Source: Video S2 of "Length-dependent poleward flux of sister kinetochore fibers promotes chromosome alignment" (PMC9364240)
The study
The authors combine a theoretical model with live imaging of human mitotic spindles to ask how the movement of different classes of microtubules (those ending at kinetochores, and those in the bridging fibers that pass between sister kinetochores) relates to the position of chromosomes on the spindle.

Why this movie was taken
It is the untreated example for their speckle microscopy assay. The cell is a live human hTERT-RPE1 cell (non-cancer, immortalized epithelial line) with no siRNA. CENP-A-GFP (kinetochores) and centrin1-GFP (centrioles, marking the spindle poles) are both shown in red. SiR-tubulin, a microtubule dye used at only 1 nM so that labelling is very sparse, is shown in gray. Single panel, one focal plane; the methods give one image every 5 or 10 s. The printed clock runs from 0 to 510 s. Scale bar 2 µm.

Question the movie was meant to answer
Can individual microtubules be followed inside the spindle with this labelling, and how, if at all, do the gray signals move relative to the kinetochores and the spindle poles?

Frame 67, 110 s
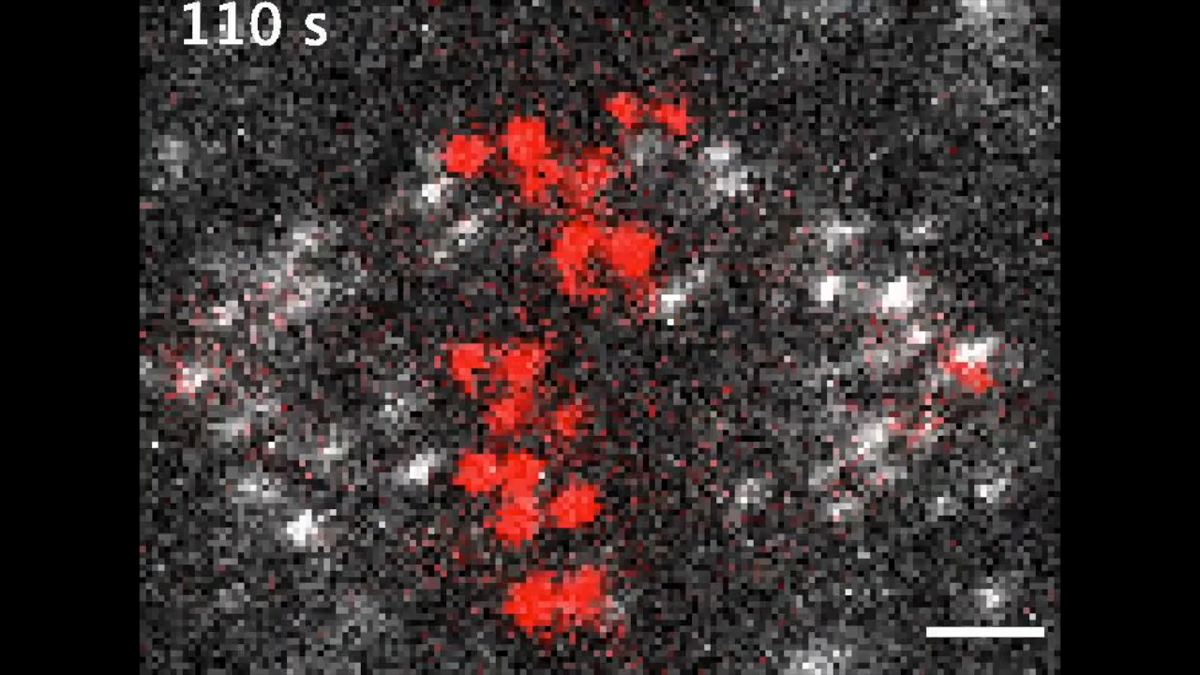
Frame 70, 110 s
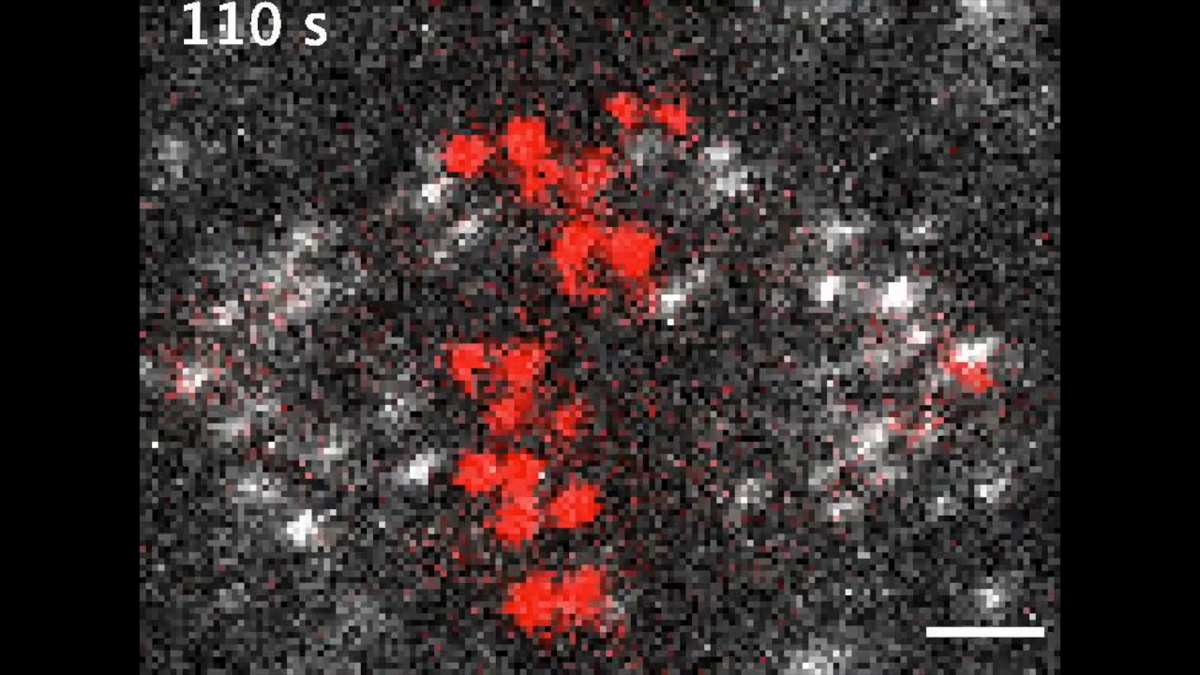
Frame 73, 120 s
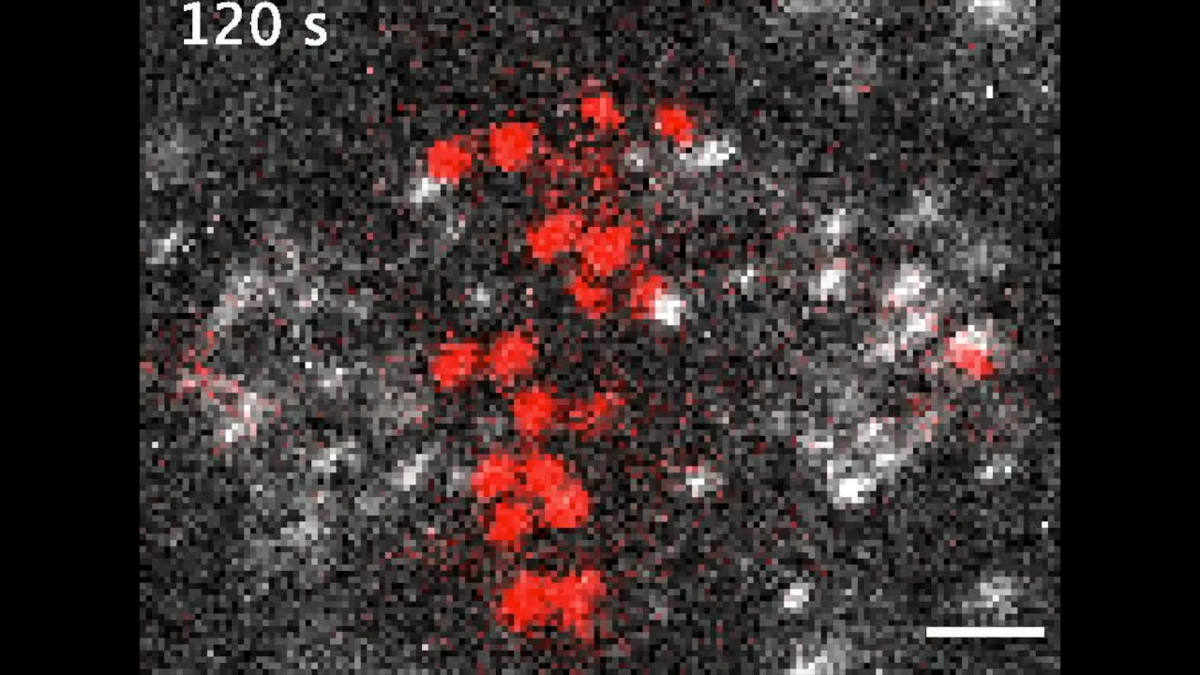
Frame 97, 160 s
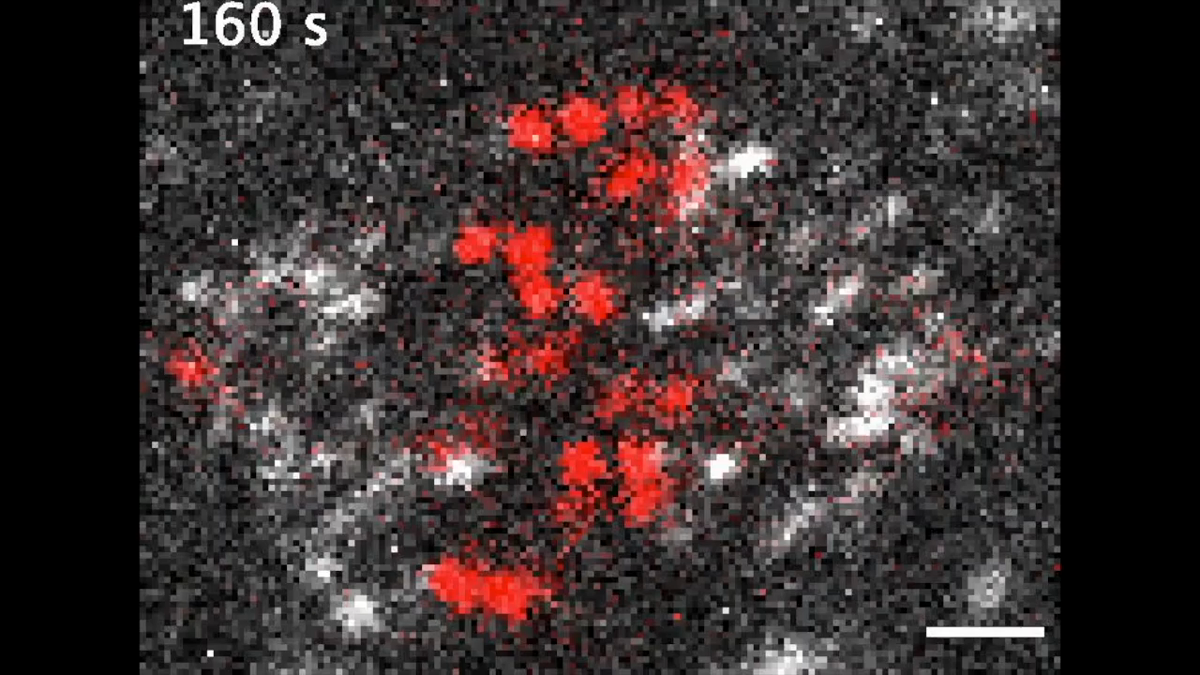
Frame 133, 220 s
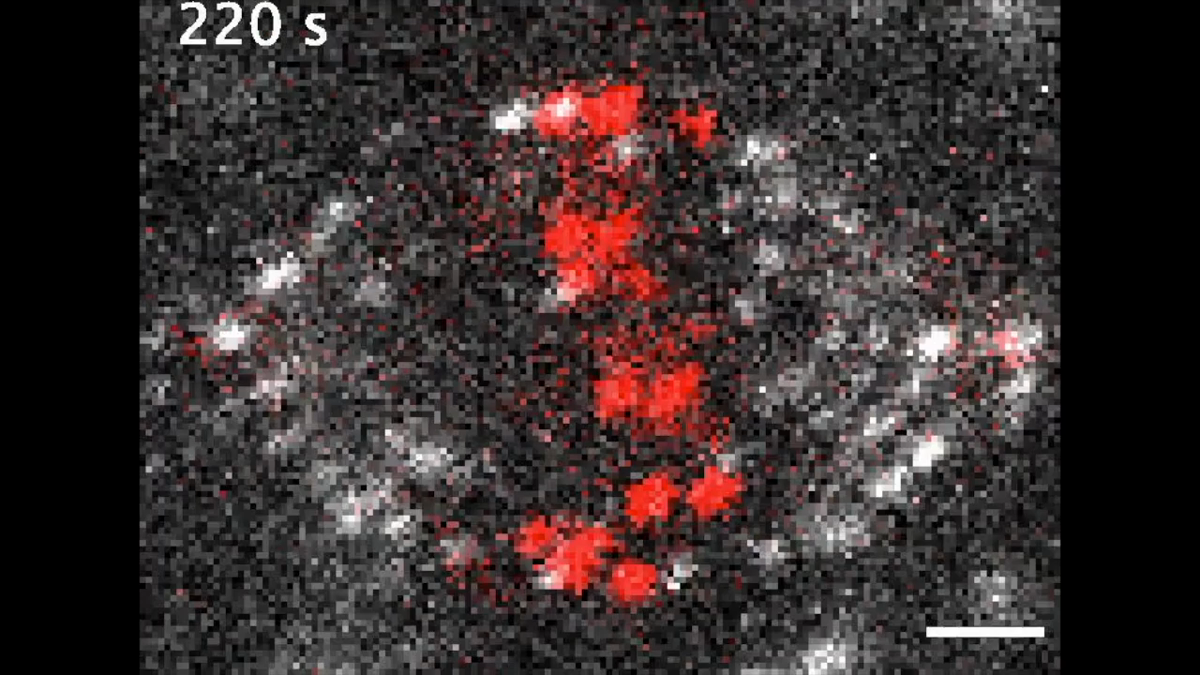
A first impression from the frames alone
Chromosomes move as alternating blocks: four neighbouring zones of the plate travel in opposite directions. Seen: the uppermost pair travels about 2 µm toward the pole on the right. The two pairs below it move together about 0.8 µm the other way. The next three stacked pairs move together about 1.4-2.2 µm rightward, and the lowest pairs shift left. Direction changes sharply between blocks only about 1 µm apart, and the plate becomes zigzag. The notes call this independent oscillation, but within a block the pairs keep step. Poles shift far less, so drift cannot explain opposite blocks. Established: neighbouring chromosomes can be positively correlated, probably through crosslinks between adjacent fibers. Inference: coupling may be short-ranged with sharp boundaries, or neighbouring blocks may be actively anticorrelated. With four blocks, alternation could also be chance.

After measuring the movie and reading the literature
Zigzag chromosome motion fits loosely coupled oscillation
For 50 seconds, neighbouring chromosomes in one untreated human cell moved in opposite directions and looked like four alternating blocks, but counting 11 visible pairs in that period, and all tracked pairs through metaphase in that cell, shows about as many direction changes as shuffled pairs would give.

At metaphase, human chromosome pairs swing back and forth along the spindle. The first reader saw, between 140 and 190 s, four neighbouring zones of the plate travelling in alternate directions, and asked whether fiber coupling has sharp borders or even opposes neighbouring blocks. The decisive checks, 3D tracking in many untreated cells and cutting a fiber at a border, cannot be run on these files. Everything below on untreated motion is one cell, and cause is untested.

The movements are real. There are 52 distinct images 10 s apart. The top pair moved 2.1 µm right, two pairs below 0.8-1.0 µm left, four more 1.5-2.4 µm right and one low pair 0.8 µm left; poles moved 0.1-0.35 µm.

The block description is weaker. Beside the top pair, another closes up with its right kinetochore going left. The lowest "pair" separates into two that go opposite ways, with identities inferred. Two pairs at the sharpest border began dim, perhaps at another depth.

The order is near chance. Nine pairs gave four runs of direction where five are expected (P=0.35); 11 units gave seven against 6.1. Through metaphase, runs totalled 183 against 187 in shuffled plates, and 150 against 150.5 at the longer step. Velocity correlation had no significant negative lobe at 1.3-3.2 µm at 20-30 s lags (p=0.31, 0.14).

Some results point the other way. At 50 s lag the lobe reached p=0.046, falling to p=0.37 without the hand-picked window. Across all distances this cell departs from independence (p=0.005-0.03), through a positive correlation at 4.5-6.5 µm, also weaker without that window. The 2-3.2 µm value is below zero in 6 of 8 cells, none beyond z=-1.9. The test sees strong effects: sisters correlate at 0.89-0.97 and alternation carrying half the variance is found in 78-95% of trials. Alternation carrying 30% would be missed in 25-57%.

In other movies, 0 of 7 depleted panels reached z=-2 at 1.3-3.2 µm, 6 of 7 were weakly positive for near neighbours, and 6 of 7 were negative at 4.5-6.5 µm, so the long-range peak may be drift or plate bending in this cell.

The source discussion already mentions correlated neighbours; Figures 2 and 4 do not plot it, and Figures 1, 3, 5 and 6 were not opened. A later RPE1 study states neighbour correlation and speculates that variability prevents synchrony. I conclude that ordinary, loosely coupled oscillation is enough for this zigzag. Strong alternation is unlikely in this cell; weak alternation is not excluded.

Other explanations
(a) Short-range k-fiber crosslinking strong enough to make blocks with sharp borders, about 8%. For: C/D keep step, E-H keep step, near-neighbour correlation positive in 7 of 8 cells. Against: run counts equal shuffled ones, and the two overlapping lowest pairs diverge (identity inferred).
(b) Active anticorrelation of neighbouring blocks, about 4%. For: p=0.046 at 50 s lag; 2-3.2 µm below zero in 6 of 8 cells. Against: p=0.37 without the picked window; 0 of 7 other panels reach z=-2 at 1.3-3.2 µm.
(c) A slow whole-plate bend, or spindle drift/rotation, as the main organiser, about 8%. For: correlation at 4.5-6.5 µm is positive (z=2.4-3.0; z=1.9-2.1 without the window), and the right pole moves from x=948 to about 1020 px while the left leaves focus. Against: of the 7 other panels, 1 is positive (Kif18A+Kif4A+PRC1, z=+2.3) and 6 are negative (Ndc80 z=-2.1); a smooth bend does not give the 1-µm D/E reversal.
(d) Frame or tracking artefact: excluded as sole cause (unique images, large shifts, sisters agree). Pairs entering focus do blur identities at top and bottom.

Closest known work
Nearest opened: PMC12935310 (passages read), RPE1 lattice light-sheet tracking; states that dynamics of neighbouring non-sister kinetochores are correlated (citing Vladimirou) and speculates that random variability prevents oscillation synchrony. Same cell type and picture; no alternating blocks in the passages read. PMC5845649 (passages read): neighbouring pairs oscillate in a coordinated way, modelled by springs between adjacent k-fibers; same positive coupling, no blocks. PMC10348741 (passages read): poles coordinate k-fiber length between neighbours; about length, not oscillation phase. PMC9364240 (source, read in passages). Vladimirou et al. 2013, Dev Cell, is the primary result but was not opened; it is known here only through these citations. PMC4664287 and PMC4742958 were seen only as search results. What is left as new: nothing shown; only the untested plate-mode hint.

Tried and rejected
Mean-subtracted correlations were dropped for raw ones because subtraction biases them negative. A sign-flip null treating fragments as independent (there the 1.8-2.4 µm bin fell below the null at 50 s, -0.35 against -0.29) was replaced by one grouping sisters and stitched fragments. The 4.5-6.5 µm peak was considered as a plate mode: the maximum-statistic p rises from 0.005-0.03 to 0.11-0.19 without the chosen window, and 6 of 7 other panels have the opposite sign. Two scripts failed (missing module; scale-bar threshold) and were rerun.

